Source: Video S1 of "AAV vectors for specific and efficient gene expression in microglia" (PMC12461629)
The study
The authors build AAV vectors intended to express genes in mouse microglia, the brain's resident immune cells, using the mouse Iba1 promoter plus microRNA target sequences meant to suppress expression in other cells. They test where the vectors express and whether they can be used for live imaging.

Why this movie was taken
It tests whether the vector can be used for physiology. A vector carrying the calcium sensor jGCaMP8s (brighter when calcium rises) was injected into the motor cortex of wild-type C57BL/6J mice; 3-4 weeks later acute brain slices were imaged at room temperature. This is one greyscale channel, a single spinning-disk confocal plane. ATP (100 µM) is added to the bath for 1.5 min, which the authors say is marked in the video. Images were taken every 2 s; playback is 60 times real time at 30 frames per second. Scale bar 10 µm. In a single plane, brightness can depend on calcium and also on cell parts moving in or out of focus.

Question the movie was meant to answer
What do the sensor signal and the shape of the labelled cell do before, during and after ATP application?

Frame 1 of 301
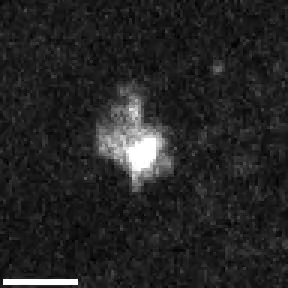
A single microglial cell, the cortex's resident immune cell, sits in the slice apparently at baseline, since no ATP mark is shown yet. Its cytosol carries jGCaMP8s, expressed from the AAV through the Iba1 promoter. In other work, resting microglia keep cytosolic calcium low and mostly quiet while their fine processes keep extending and retracting to survey the tissue. ATP, which leaks from injured or very active cells, acts on them as a damage signal: P2X channels admit calcium, Gq-coupled P2Y receptors release it from the ER through IP3, and Gi-coupled P2Y12 steers process movement. Bath ATP will test whether this cell still senses and responds to that signal, and because it arrives from all sides it offers no single source to grow toward.

The cell has a compact bright core about 4–5 µm across, probably the soma or part of it, with a dimmer, broad sheet on one side, a stubby process rising about 5 µm from the body and shorter protrusions opposite. Few fine branches are seen, either because they leave this plane or are too dim, or because slicing has made the cell less ramified. The core is saturated and thick, so its brightness does not prove high calcium; the thin sheet and processes should show a rise more clearly.

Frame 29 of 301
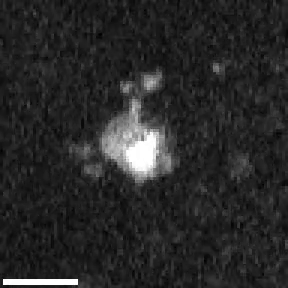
The microglial cell is remodelling its edges before any ATP mark appears, much like baseline surveillance. Over about 56 s its stubby process slims to a narrow stalk, and its tip resolves into two arms that end as separate rounded tips, the larger reaching about 2 µm beyond the earlier faint tip. Separate patches also emerge a few micrometres beyond the broad sheet, probably ends of processes linked to the cell outside this plane. Meanwhile the sheet draws in around the stalk and becomes smoother and rounder, and the small protrusion opposite shortens, so extension and withdrawal occur together.

Such motility is usually driven by local actin assembly and disassembly, with bulbous tips sampling the surroundings, though drift in focus could contribute. The sheet and stalk show no shared, sustained brightening, so there is no sign of a cell-wide calcium rise; the new tips' brightness probably reflects cytosol entering the plane, but a local calcium signal remains possible.

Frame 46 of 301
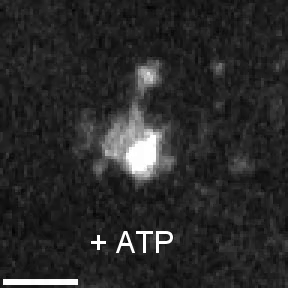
The cell has not yet answered ATP. The mark has only just appeared, and the sheet, stalk and opposite protrusion show no shared brightening. ATP probably still has to wash into the chamber and diffuse through the tissue, where ectonucleotidases also break it down, so a lag is expected and this remains effectively baseline.

Over these 34 s the cell keeps remodelling. Its forked process resolves to one branch: the smaller arm fades over the first 15–20 s, while the larger tip rounds into a bulb and shifts about 1 µm outward on a continuous stalk. Losing one arm while keeping the other fits trial-and-error sampling by local actin turnover, though the lost arm may simply have left the plane. Beside the sheet, one patch fades, another lies closer to the cell, and a faint new one appears. The sheet narrows and tapers into the stalk's base, perhaps as cytoplasm redistributes. Because this motility precedes the ATP mark, similar movements later cannot automatically be credited to ATP.

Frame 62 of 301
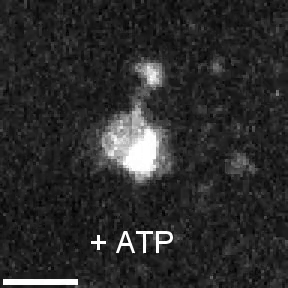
The microglial cell probably begins its calcium response only at the very end of this interval, about 32 s into the marked ATP period. For most of it the sheet stays within its usual fluctuation; then, in the last 2 s frame, it brightens by about 15%, several times the preceding frame-to-frame noise, while the cell's outline barely grows. That fits a calcium rise better than more of the body entering the plane, although one frame is thin evidence. The bulb and stalk do not yet join in. Sensor speed is an unlikely cause of the delay, since jGCaMP8s rises within milliseconds (PMC10060165). More likely too little ATP has reached the receptors, although the saturated core could hide an earlier somatic rise.

The process keeps exploring: its bulb lengthens outward, then by the last frame bears a short side lobe of about 1–2 µm while the stalk just behind it dims. The patches beside the sheet fade gradually, and the protrusion opposite blurs into a diffuse margin. These fit local withdrawal and reshaping or a small focus shift, and resemble the earlier motility too closely to credit to ATP.

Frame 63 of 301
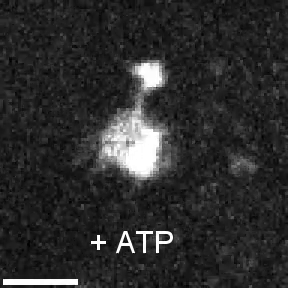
The calcium rise now spreads to the microglial cell's process, about 34 s after the ATP mark appeared. Within one 2 s frame the process's bulb jumps from moderate signal to near saturation while keeping almost the same outline. The sheet, which had begun to brighten one frame earlier, rises further, and the saturated core spreads into it. Such a fast rise in separate parts of one cell, with little change in shape, fits jGCaMP8s reporting calcium better than cytosol moving into the plane. The sheet's lead of one frame suggests that the body responded slightly before the bulb, though 2 s sampling and a clipped core make that order tentative.

ATP has probably reached an effective level, opening P2X channels, driving P2Y-linked ER release, or both; the movie cannot separate them. The bulb's high surface-to-volume ratio may favour a strong local rise once it starts, but the clipped core prevents comparison with the soma. The stalk changes little, perhaps because it is so thin, and the distant patches do not brighten, so a response throughout all processes is not shown.

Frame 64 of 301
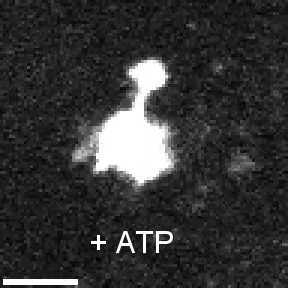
The microglial cell's calcium response to ATP has now become cell-wide. Within 2 s, the sheet, stalk, bulb and opposite protrusion all reach saturation as one continuous shape. Since the bulb and sheet brightened before the stalk, calcium probably rose at several sites, as expected with ATP arriving from all sides, and then filled the rest by more channel entry, IP3-driven ER release or diffusion. A 2 s interval cannot tell these apart, and clipping hides the peak. The stalk's earlier dimness was therefore not simply due to its thinness, as I suggested; its calcium was probably still low.

The cell looks larger and more angular, but growth this fast is unlikely. More probably the sensor has lifted thin, previously dim cytoplasm above detection. A short process beside the sheet now shows a link to the cell, supporting the idea that nearby patches belonged to it. The far patch stays dim, so it may be a separate structure or simply not responding.

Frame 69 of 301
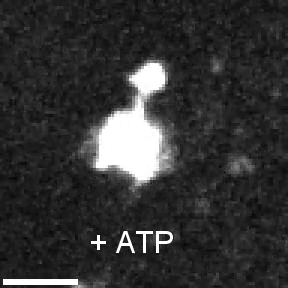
The microglial cell's calcium is probably passing its peak and starting to fall at the thin edges, although the ATP mark is still on. Over 10 s, the short side process fades steadily and the flank opposite it drops from saturation to a dim fringe. The bulb's bright outline shrinks slightly, and the stalk narrows and dims just below it. Since the fringe still occupies nearly the same place, falling calcium explains it better than retraction, supporting the view that the cell's sudden enlargement was mostly sensor brightening. Real withdrawal may contribute at the fading side process.

Thin cytoplasm may clear first because membrane pumps serve little volume there, while ER uptake, receptor desensitization and ATP breakdown could all weaken the signal. The body and bulb remain clipped, so calcium there could be steady or already falling. The far patch again does not follow the cell, making it more likely to be separate.

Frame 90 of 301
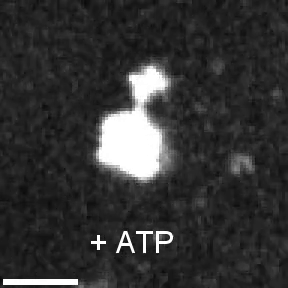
The microglial cell is holding its calcium above baseline as the ATP mark nears 90 s. The sheet and bulb, both below saturation before the response, stay clipped throughout these 42 s. A sustained phase like this usually needs calcium entry, through P2X channels or through store-operated channels opened after ER release, as shown for the ADP response of human iPSC-derived microglia (PMC8906810), though clipping could hide a partial decline. The fall I inferred at the thin edges has not spread: one flank's fringe disappears mostly within the first 15 s, but the opposite fringe persists dimly, so local withdrawal may explain part of that loss.

The process is also reshaping. Its bulb gradually becomes angular and lobed, its outer edge draws back about 0.5 µm, and its base broadens toward the body, leaving a shorter neck. The notch in the body's margin slowly fills. Calcium- and P2Y12-linked actin remodelling could drive this, but similar motility preceded ATP, and saturation blurs the true outline. No new process grows out yet. ATP arriving from all sides does not rule outgrowth out, since nondirectional ADP extends processes in iPSC-derived microglia (PMC8906810) and this study's GFP-labelled cells extend processes in bath ATP after a delay.

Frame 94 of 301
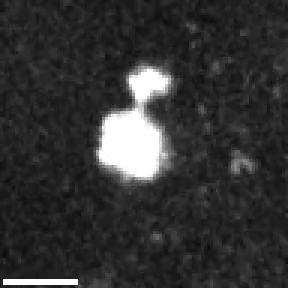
The microglial cell keeps its calcium high as the ATP period ends. The mark disappears after about 90 s, yet the body and bulb stay saturated for these 8 s, and neither they nor the thin margins show a clear, shared dimming. This does not yet show that the response outlasts ATP. The cell began responding just over 30 s after the mark appeared, so ATP probably also takes tens of seconds to leave the chamber and tissue, although ectonucleotidases would speed its loss. Lingering ATP could keep P2X channels open, or store-operated entry could continue without it, and clipping could hide an early decline.

The cell's shape changes only slightly. The bulb's lobes smooth into a rounder outline, and a faint fringe less than 1 µm wide grows along the body's margin opposite the process. This could be slow edge remodelling or a small focus shift, and is too slight to link to ATP removal.

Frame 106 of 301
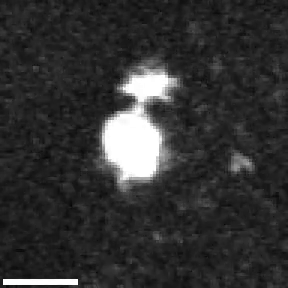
The microglial cell keeps its calcium high while it reshapes its edges, now about 30 s after the ATP mark disappeared. The body and most of the bulb stay clipped, with no shared dimming. This is close to the roughly 32 s the response took to begin, so leftover ATP could still explain the persistence, as could store-operated entry.

The bulb flattens and spreads sideways across its stalk, gradually gaining pointed ends and widening by about 2 µm, while a dim fringe forms along its outer edge. That looks like cytoplasm thinning into a lamella, probably through local actin assembly. In cultured microglia, ATP causes such membrane ruffling through P2Y12 and Rac, but that is only a possible link here. On the body, one corner withdraws by roughly 1–1.5 µm and the outline rounds, while a small protrusion emerges beside it. These opposite changes argue against a general calcium fall or simple drift, though local movement through the plane could contribute.

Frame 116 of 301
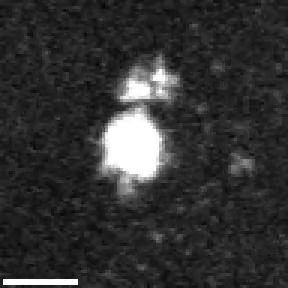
The microglial cell's process now breaks up from a solid bulb into separate lobes, while its body stays clipped about 50 s after the ATP mark vanished. Within about 4 s the bulb loses saturation in patches, and a dim cleft then deepens between a lobe near the stalk and a farther one, which sends out a spike about 1 µm long. Some spots stay bright as their neighbours dim and the tip reshapes, so uneven thinning by actin-driven ruffling or branching fits better than a calcium fall alone, and supports the earlier lamella reading. The stalk also fades, probably by thinning or leaving the plane, but falling calcium in the process could contribute to both.

On the body's far side, the small protrusion lengthens by about 1 µm and broadens, and a second one sharpens at the corner before partly fading. The body's calcium signal has outlasted the response's onset lag of about 32 s, but washout may be slower than arrival, so continued ATP drive remains possible.

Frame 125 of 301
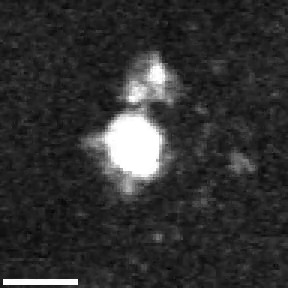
The microglial cell extends a new protrusion from its flank while its older process keeps thinning, nearly 70 s after the ATP mark vanished. From a barely visible nub, a dim projection becomes clear about 10 s into the interval, then lengthens and brightens to a tapered point about 3 µm from the body. Growth over several frames at one site fits local actin-driven extension, though a process swinging into the plane could look similar. Because comparable motility preceded ATP, it need not be an ATP effect.

In the older process, the lobe nearer the stalk loses most of its saturation while the farther lobe keeps a bright core. The cleft between them partly fills with dim cytoplasm, so a ruffled thin sheet now fits better than the separation into lobes I described. Uneven thinning or locally falling calcium could explain the dimming. The body stays clipped, so its calcium recovery still cannot be judged, although its lower corner recedes into a dim fringe.

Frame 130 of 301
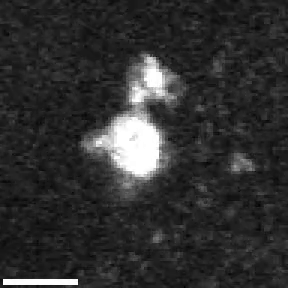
The microglial cell has probably begun to recover from its calcium rise, nearly 80 s after the ATP mark vanished. A small spot about 1 µm across drops below saturation near the body's centre within the first 2 s and persists, then the margin beside the flank protrusion loses saturation over the last 4–6 s. Falling ATP would reduce channel entry and IP3 production, letting membrane pumps and ER uptake lower calcium. The central spot may be an organelle or part of the nucleus holding less sensor, so it would unclip first. Most of the body remains clipped, so this looks like an early decline, not a return to baseline.

The older process dims alongside the body over the first 8 s, losing about a sixth of its signal, and its far lobe's saturated core shrinks, which favours a shared calcium fall. In the last frame the process then rebrightens along its length, including the stalk and far lobe, while the body is still dimming. The rebound is too fast for slow thinning and may be a fresh, local calcium rise, though cytoplasm returning to the plane could look similar. The flank protrusion thickens at its base and the lower protrusion fades, so remodelling continues underneath.

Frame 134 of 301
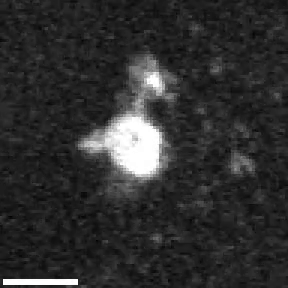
The microglial cell's calcium recovery is interrupted by a brief rebound across the cell, about 78–80 s after the ATP mark vanished, and then resumes. In the first frame of the interval the body refills to saturation, including its central spot, while the process stays bright and the flank protrusion and thin margins brighten; within about 4 s the body's half toward the flank protrusion is again losing saturation. Separate parts brightening within 2–4 s, with little change in shape and no change in the far patch, fits a short calcium rise better than a focus shift. In BV2 microglia, ATP at 100 µM or below can evoke calcium oscillations attributed to P2X4 (PMC5083710), so residual ATP could drive this, as could renewed ER release.

The body and older process then fade together. The process's near lobe dims, its stalk narrows to a thin strand, and the far lobe's bright core shrinks within a dim sheet, so local thinning or withdrawal probably adds to falling calcium. The flank protrusion stays brighter and its tip sharpens, probably because it is still gaining cytoplasm.

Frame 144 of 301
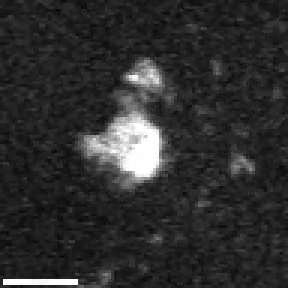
The microglial cell's calcium keeps falling in steps, with a second cell-wide rebound before a wider drop, about 106 s after the ATP mark vanished. The half of the body toward the flank protrusion dims in patches over the first 6 s, refills over the next 10 s, then drops more widely within the last 4 s. The flank protrusion and the older process rise and fall with it, while the far patch does not, which favours repeated calcium release or entry over small focus shifts. The rebound comes about 20 s after the previous one and is slower and weaker in the process. Two events are too few to call an oscillation, but they fit recurrent calcium rises riding on a recovery as ATP washes out. The opposite half stays clipped, probably because it is thicker or denser in sensor, so it would hide a similar decline.

The flank protrusion stops lengthening and broadens into a blunt lobe, as cytoplasm spreads at its tip and base. In the older process, the bright core stretches across the far lobe, which becomes wedge-shaped, while the thin stalk gives way to a wider, dimmer sheet. This fits continued actin-driven ruffling better than simple withdrawal.

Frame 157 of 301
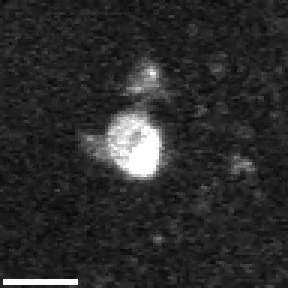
The microglial cell's calcium recovery now looks sustained, about 130 s after the ATP mark vanished. The half of the body toward the flank protrusion stays below saturation throughout these 26 s instead of refilling, and its dim central spot widens. The flank protrusion fades gradually, mostly in the second half of the interval, while reaching nearly as far as before, so falling calcium or thinning explains it better than withdrawal. The older process dims over the same period. This shared decline, with the far patch nearly steady, makes a focus shift less likely and fits pumps and ER uptake finally outpacing entry and release. The half still clipped probably includes the core that was saturated before ATP, so it need not mean calcium remains high there.

Remodelling continues: the lower protrusion disappears within about 8 s, the body rounds, and the older process narrows to a slanted wedge on a faint link, probably as cytoplasm withdraws or leaves the plane.

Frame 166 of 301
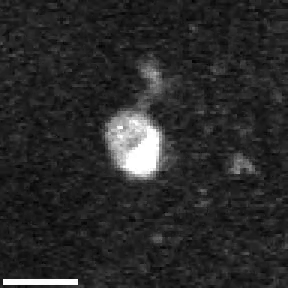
The microglial cell now pulls in its flank protrusion while its calcium stays in recovery, about 148 s after the ATP mark vanished. The protrusion reached about 4 µm from the body; its tip steps inward over the first 8 s or so to a nub, then disappears into a smooth margin. I read its earlier dimming as falling calcium or thinning, and actual withdrawal now follows, probably as its actin core disassembles. This is fast for a microglial process, so thinning or leaving the plane may contribute.

The older process slims rather than shortens. Its side lobe nearer the body fades, its bright spot dims, and a slender curved strand reconnects it to the body at about the same reach, as if a ruffled sheet were collapsing into a stalk.

The body's dimmer half has not refilled, and the clipped part is slightly smaller. A saturated core beside dimmer cytoplasm resembles the pre-ATP pattern, which favours continuing calcium recovery, though complete return to baseline is not shown.

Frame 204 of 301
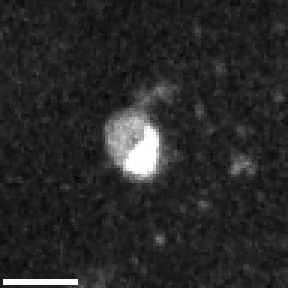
The microglial cell's calcium keeps falling slowly towards rest, about 224 s after the ATP mark vanished. The outer part of the body's dimmer half reaches its pre-ATP brightness within the first 10–20 s, while the zone beside the core is still fading and remains slightly above it. There is no refilling to saturation, as expected if pumps and ER uptake now dominate over entry and release. The far patch stays about as bright, so bleaching or a focus shift is less likely to explain the fading. The clipped half hardly changes beside it, which suggests that its brightness comes mainly from thickness, dense sensor or perhaps autofluorescent material, rather than from persistently high calcium.

The older process is still being rebuilt. It briefly forks, then its outer arm fades within the first 26 s or so, while a dim side arm nearer the body remains. The process now leans away from the flank where the earlier protrusion grew, and reaches about 5 µm instead of 7 µm. This resembles the arm loss seen before ATP, so it fits ordinary actin-driven sampling, although the lost arm may be too dim or out of plane.

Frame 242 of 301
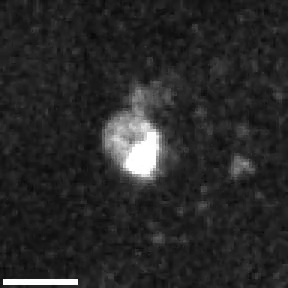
The microglial cell's calcium has levelled off about 300 s after the ATP mark vanished. The body's unclipped half shows no further clear fade over most of these 76 s, as expected once pumps and ER uptake again balance calcium entry and release. Its brightness now lies close to the range it had before ATP, in the zone beside the core as well as at the outer edge, so the part of the cell that can be read has returned approximately to rest. The body's shape differs from before and the core is still clipped, so the core's own recovery cannot be checked. The dim central zone recurs beside the core and is now about 2–3 µm across, which favours part of the nucleus or a large organelle holding little sensor over a local calcium dip.

The process keeps exploring by replacing one arm with another. Its slanted arm holds for about 26 s, then fades from the tip while the side arm nearer the body strengthens into an upright lobe reaching about 4 µm, with a faint sheet left beside it. Local actin turnover probably drives this, though movement through the plane could contribute. It resembles the surveillance seen before ATP, so motility persists without a visible calcium rise.

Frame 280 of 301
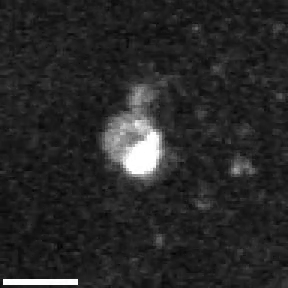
The microglial cell shows one small, passing rise in signal at about 330 s after the ATP mark vanished, then settles again, while one process goes on exploring. The unclipped half of the body brightens by about 12% over some 15 s and falls back within about 10 s, ending slightly dimmer than it began. The margin beyond the core brightens with it and the process slightly, while the far patch does not, so a weak spontaneous calcium event is possible; it is small enough that a slight focus shift could also explain it. In awake mice, only a small subset of microglia show spontaneous calcium transients (PMC7402678). The dim central zone stays beside the core throughout, which further favours part of the nucleus or an organelle over a passing calcium dip.

The process changes form rather than reach. Its upright arm first merges into a broad, faint sheet leaning away from the flank side, then the sheet narrows over the second half of the interval into a compact lobe on a short neck, still about 4 µm from the body. Local actin turnover probably spreads and gathers this cytoplasm, though movement through the plane could contribute. The upright arm that seemed to be replacing the slanted one was therefore not yet a settled branch. No lasting new process forms, so ATP has left no obvious directed outgrowth in this plane.

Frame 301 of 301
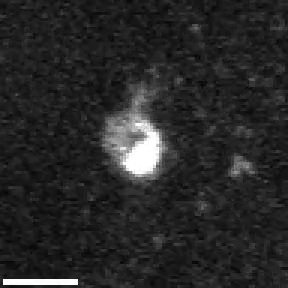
The microglial cell ends the recording with calcium low and stable, about 418 s after the ATP mark vanished, while its one visible process keeps remodelling. The unclipped half of the body shows no shared rise over these 42 s and stays within its pre-ATP range, with its outer edge slightly below it. The rim between the clipped core and the process base flickers only within its usual range, and the dim central zone remains beside it.

The process loses its compact lobe within about 14 s, becoming a dim, frayed sheet with wispy ends on a narrow stalk. Its main part still reaches about 4 µm, so cytoplasm is probably thinning and spreading through local actin turnover, though some may be leaving the plane.

Overall, ATP was followed by a delayed, cell-wide calcium rise that outlasted the mark, then subsided in steps with two brief rebounds. Motility occurred before, during and after it, so this one cell does not show that ATP caused the shape changes. A GFP-labelled microglial cell from the same study, whose signal does not report calcium, does reshape faster during and after bath ATP, so an ATP effect on shape remains plausible.

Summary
The microglial cell senses extracellular ATP, raises its cytosolic calcium, then clears it while its edges keep moving. Before ATP (0–90 s), the sheet and stalk showed no shared calcium rise, yet the process lost one arm and formed a bulb. The ATP mark appeared at about 90 s. At 122 s the sheet began to brighten, at 124 s the bulb joined, and by 126 s the signal was cell-wide. In other work, P2X channels and P2Y-driven ER release produce such rises; this movie cannot separate them. The mark vanished at about 182 s. The process began to lose saturation at about 212 s, the body at about 250 s. Calcium then fell in steps, with brief rebounds shared by body, process and flank protrusion at about 260 and 282 s. The readable half of the body was close to its pre-ATP brightness at its outer edge by about 340 s and overall by about 430 s, probably as pumps and ER uptake balanced entry and release. A small, passing brightening followed at about 512 s. Meanwhile the bulb spread into a ruffled sheet, and a flank protrusion grew and withdrew (about 230–330 s). One process was still remodelling at 600 s, probably through actin turnover.

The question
The movie answers partly. The sensor signal is quiet in the sheet and stalk before ATP (frames 1–46), rises abruptly during it (frames 62–64), outlasts the mark (frames 94–116) and subsides in steps (frames 126–220). The near-simultaneous rise in separate parts, without the far patch, supports calcium over focus; a GFP-labelled cell from the same study shows no such jump with bath ATP. Clipping hides the peak, the early decline and the core's true level, so return to about baseline is shown only for the unclipped half. Shape changes throughout: the process remodels before ATP (frames 29–62), spreads and lobes afterwards (frames 106–116), and ends dim and frayed (frame 301). One cell in one plane, without a vehicle control, cannot show that ATP caused this, although the GFP-labelled cell reshapes faster around its ATP period.

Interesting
1. The sheet brightens one frame before the bulb, and both before the stalk (frames 62–64). Calcium may start in the body or at several sites, perhaps where receptors or ER are concentrated. Confidence is moderate for the order, low for the cause. Faster volumetric imaging with a calcium-insensitive red fill, unclipped, plus P2X or P2Y blockers, would test it.

2. The recovery is slow and broken by two shared rebounds about 20 s apart (frames 130–131 and 138–142). ATP at 100 µM or below can evoke calcium oscillations in BV2 microglia (PMC5083710), and store-operated entry sustains ADP responses in iPSC-derived microglia (PMC8906810); lingering ATP, store-operated entry or repeated ER release could act here. Confidence is high that the signal outlasts the mark, moderate that the rebounds are calcium, low about their source. Tracer-measured washout, apyrase, calcium-free bath and store-operated channel blockers would separate these.

3. A bright core persists beside a dim zone (frames 157–301), and the core was already saturated before ATP. The zone could be nucleus or an organelle excluding sensor; the core could be thick or sensor-dense cytoplasm, or autofluorescent lysosomes. Confidence is good that the pattern persists, low about identity. Nuclear and lysosomal dyes, z-stacks and imaging of unlabelled microglia would help.

